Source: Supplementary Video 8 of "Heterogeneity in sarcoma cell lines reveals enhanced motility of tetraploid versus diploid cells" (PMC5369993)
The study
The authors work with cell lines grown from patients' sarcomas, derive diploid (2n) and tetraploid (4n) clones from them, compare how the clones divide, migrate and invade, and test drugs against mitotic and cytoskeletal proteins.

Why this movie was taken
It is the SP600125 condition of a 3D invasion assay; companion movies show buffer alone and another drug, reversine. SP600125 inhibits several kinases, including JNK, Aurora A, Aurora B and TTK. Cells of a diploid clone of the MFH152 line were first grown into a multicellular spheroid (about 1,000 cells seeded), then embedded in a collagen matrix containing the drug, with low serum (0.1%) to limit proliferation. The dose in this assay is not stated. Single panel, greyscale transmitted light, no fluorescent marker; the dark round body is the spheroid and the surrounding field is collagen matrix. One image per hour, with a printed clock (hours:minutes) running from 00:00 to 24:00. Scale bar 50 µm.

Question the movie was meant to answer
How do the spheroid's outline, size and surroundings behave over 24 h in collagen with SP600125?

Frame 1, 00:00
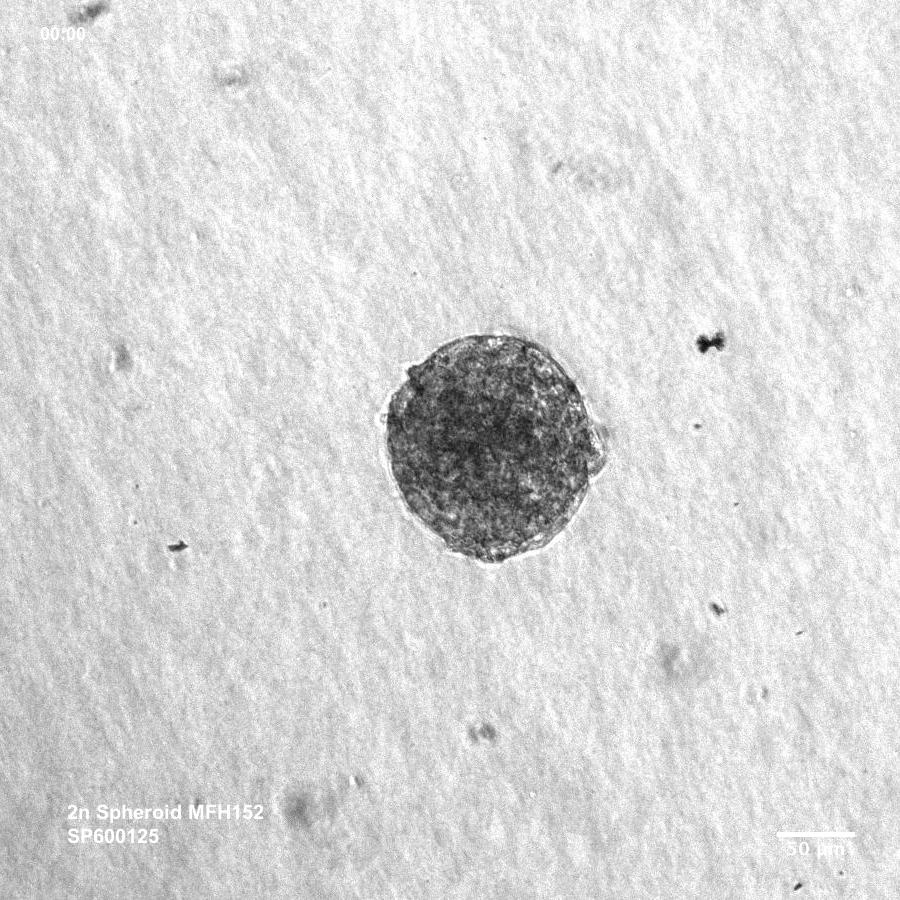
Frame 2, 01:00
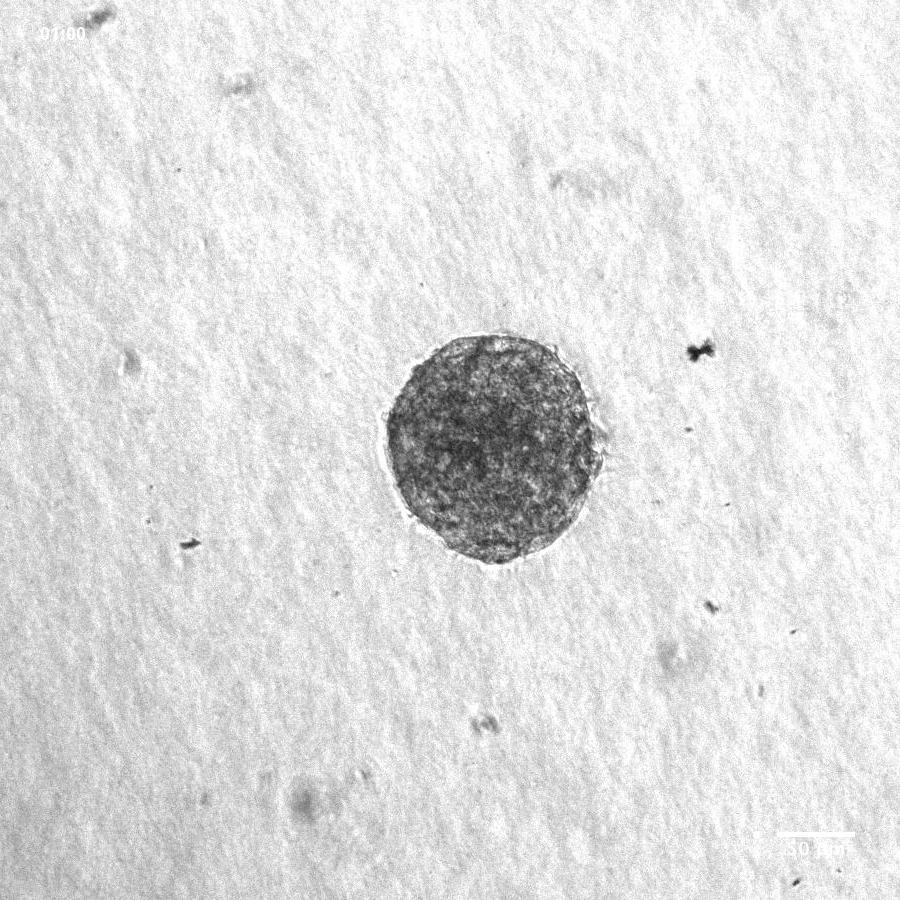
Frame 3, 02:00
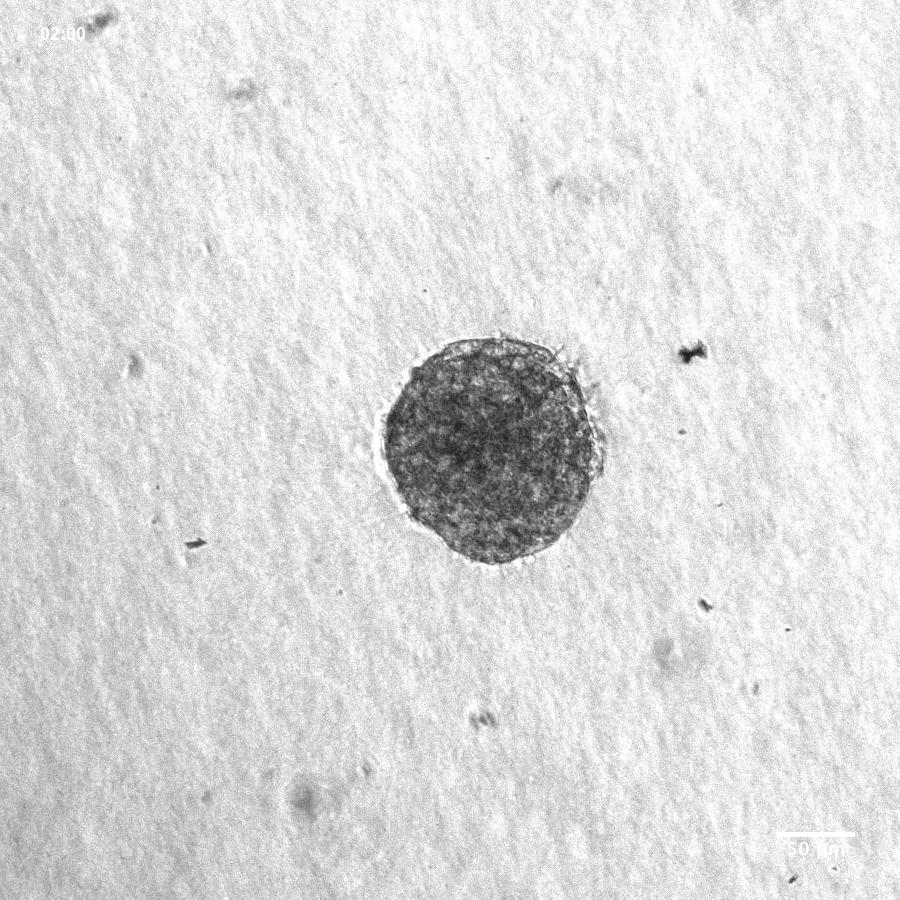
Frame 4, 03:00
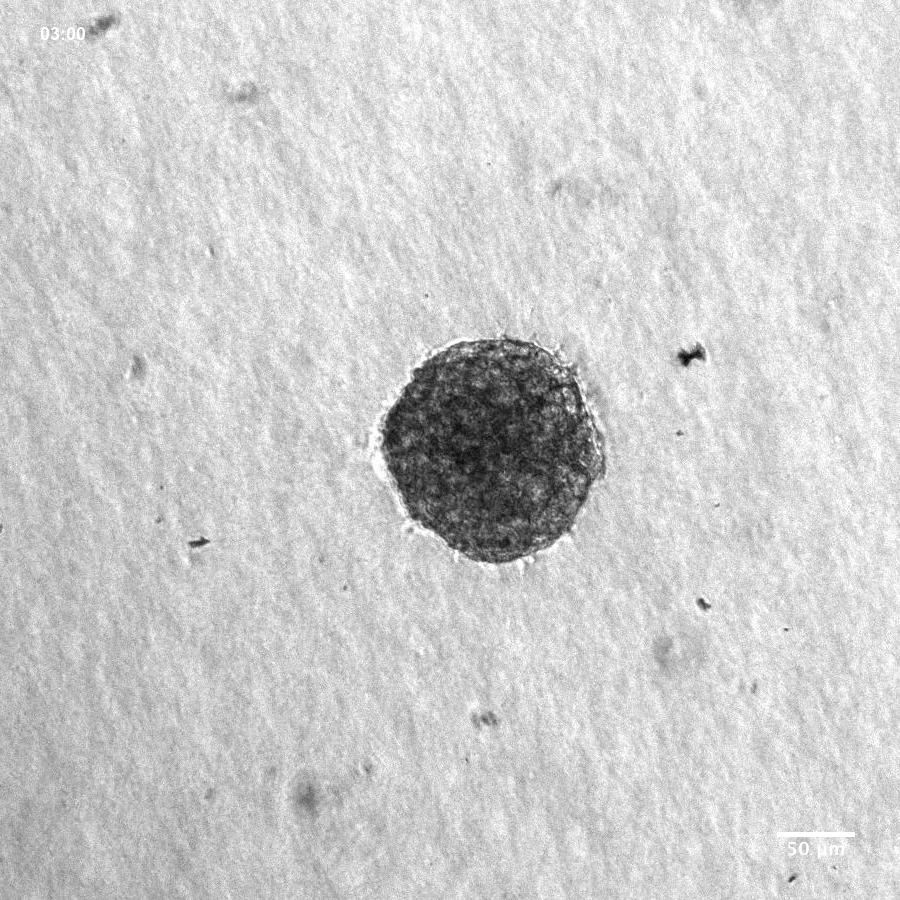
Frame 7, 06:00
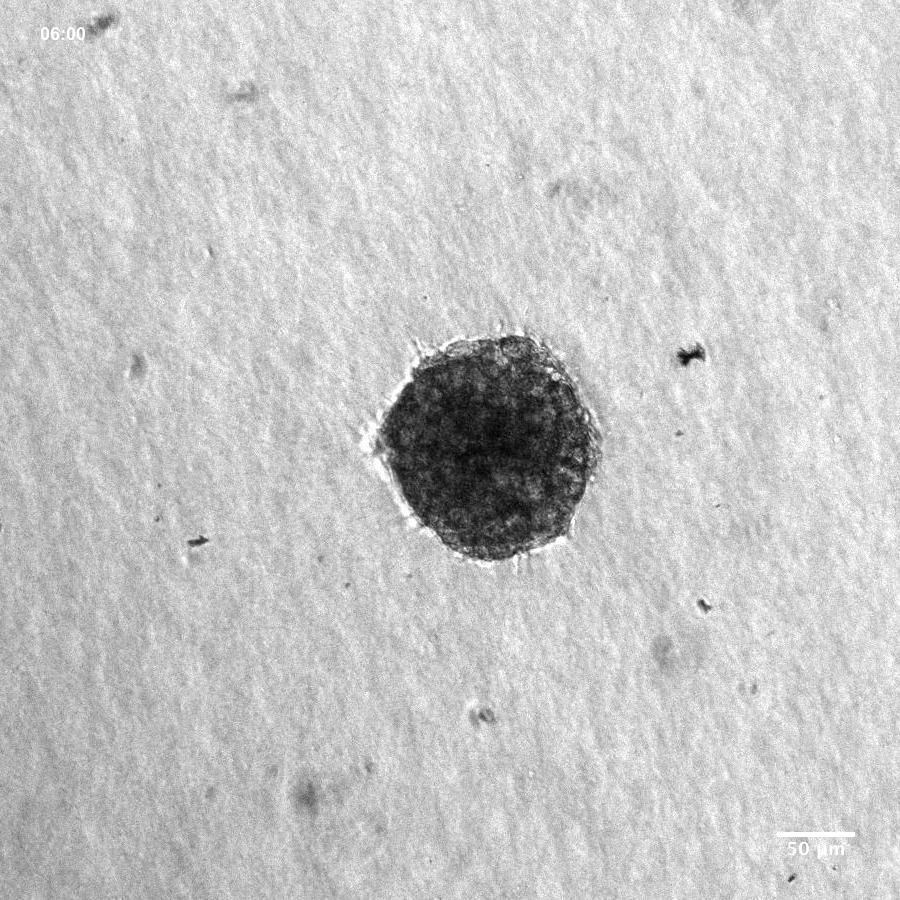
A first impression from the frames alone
The gel converges on a spheroid that does not shrink, so matrix must be compacted or reeled in at the rim. Seen: specks all round moved inward by roughly 9-15 µm by 04:00, including a small one only about 65 µm from the rim on the former-cap side, while spheroid diameter stayed constant or rose slightly to its maximum. The collagen between rim and specks therefore shortened radially by something like 10-20% (estimated by eye). Inference: rim cells probably hauled fibres in and piled them against the surface, rather than the whole mass contracting and dragging the gel with it. A compacted collagen collar could then resist exit, so the stalled invasion might be partly a matrix barrier and not only a motility block. Alternatives are displacement out of the focal plane or gel shrinkage unrelated to the cells.

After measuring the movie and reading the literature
Drugged tumour ball grips gel, then lets go
In the one spheroid filmed with the kinase inhibitor SP600125, the surrounding collagen is drawn inward for about four hours while the cell ball does not shrink, and then most of it moves back out over 20 hours, so a lasting wall of packed collagen is not a good explanation for why the cells stay in.

Two limits come first. There is one spheroid per condition and no cell-free gel, so cause is not tested. And a count of rim features did not support my earlier claim that spikes retract as the gel recoils.

The first reader saw collagen converge on a spheroid that does not shrink, and proposed that matrix piled at the rim might block exit. The convergence is real: 18 of 18 specks moved inward by 6-16 µm in four hours, with 466 of 466 tracked collagen points in all 12 sectors, while the spheroid widened slightly, from 138 to 141.5 µm. Motion is about 10 µm beyond 90 µm from the rim but 5.7 µm at 19-29 µm, a radial shortening of about 12%, matching the by-eye 10-20%. A synthetic test shows tracker bias only in the innermost band.

Pulling by the spheroid's cells is the best explanation. The motion points at the spheroid and barely changes with distance in the dense map, as can happen in fibrous gels around contractile spheroids; uniform shrinkage fits worse. The reversine gel is nearly still (0 of 12 sectors), although the tracker recovers an injected shift there. Which structures pull is unknown: most of the pull precedes the counted rise in rim features. Gel setting remains possible.

After 04:00 the gel moves outward in 12 of 12 sectors and 466 of 466 points, recovering about 60%, while shortening falls from 12% to 4%. Most of the squeeze is thus reversible. Lost tension is my inference; swelling, creep or cell death are rivals, the last weakened by the paper's low toxicity data. Cells still do not leave, so a lasting collar is a poor account of stalled invasion. Buffer agrees: gel is drawn in further while cells invade, though its early and inner tracking is weak.

The source paper reports only loss of invasion and colonised area; Fig 7A skips the peak. The nearest work, PMC4896628, already shows early contraction and rim condensation, there with invasion. What remains new is a slow recoil in one SP600125 spheroid, next to no pull in one reversine spheroid. Absolute sizes are uncertain because the scale bars disagree. Repeats with beads, cell-free gel, collagen reflection imaging and drug washout would test it.

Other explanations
1. Gel setting, shrinkage or warming around a fixed body (about 12%). For: the pull is fastest in the first hour, background brightness changes in frames 1-4, and pull precedes any countable rise in rim features. Against: uniform shrinkage should double from 100 to 200 µm, but motion is flat at 9-10 µm from about 60 to 270 µm; the reversine gel does not move, although it was another well. Not excluded without a cell-free gel.
2. Drift, zoom or focus artefact (<3%). Fitted drift 1-2 µm; tangential motion near zero.
3. Whole-mass contraction dragging the gel (<5%) for 0-4 h: diameter rises as gel converges and falls as gel recoils.
4. Gel moving past the equator out of plane (about 20% contributor to the near-rim deficit).
5. Tracker locked to a fixed pattern in reversine (<3%): an injected 5 px motion is recovered as 5.01 px and the gel follows the same 1-2 µm stage jitter as the spheroid in the early frames.
6. Swelling or creep instead of lost traction behind the recoil (about 20%).
7. Cell death behind the recoil (about 10%). Rounded cells at the late rim fit it. Against: Fig 6A death with SP600125 is close to control, and diploid death ratio is 0.21 at 10 µM, but these are not spheroids and the assay dose is unstated.

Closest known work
NEAREST: PMC4896628 (opened). CT26 spheroids in collagen contract the matrix from seeding; collagen at the surface is pushed out while collagen ~30 µm away is pulled in, giving a surface compression and condensation zone, ~14 µm accumulated displacement, and tension that promotes invasion. Same: early convergence and rim compression. Differs: no SP600125; invasion follows; its slowdown is not attributed to release of force. Left as new: only the slow ~60% recoil in an SP600125 spheroid, n=1.
PMC7192581 (opened): brightfield PIV around spheroids, flat displacement curves, mostly monotonic contractility, ~20 min twitches with relaxation in Luminal B spheroids; no 20-h relaxation in the passages read.
PMC13768457 (opened): matrix landmarks move toward MDA-MB-231 spheroids at 2-3 µm/h; no drug in the passages read.
PMC7854660 (opened): label-free spheroid deformation of collagen; proposes comparing natural and relaxed gel states to separate elastic from plastic change.
PMC6414652 (abstract only): single-cell matrix stretch and recoil.
Searches on SP600125/JNK, Aurora/TTK and reversine with traction returned no matching paper.

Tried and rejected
Withdrawn: spikes becoming fewer during recoil (a check does not show it; a check rim texture rises from 1.6 to 1.9 by 04:00 and stays near 1.9-2.0). Direct frame 5-to-25 PIV in buffer: search range too small. Buffer direct frame 1-to-5 PIV gave 0.5-2 µm outward in the far bands, against 3.8 µm inward when chained; a size or focus jump after its first frame makes its early hours uncertain. Buffer tracking keeps only 68 of 503 points to 24 h, and inner bands reverse as cells invade; 11 of 68 points move out after 4 h, so only outer bands are used. Reversine segmentation gave a spurious size jump in frames 1-4. Speck-only exponent fits were poorly constrained. OpenCV was unavailable.

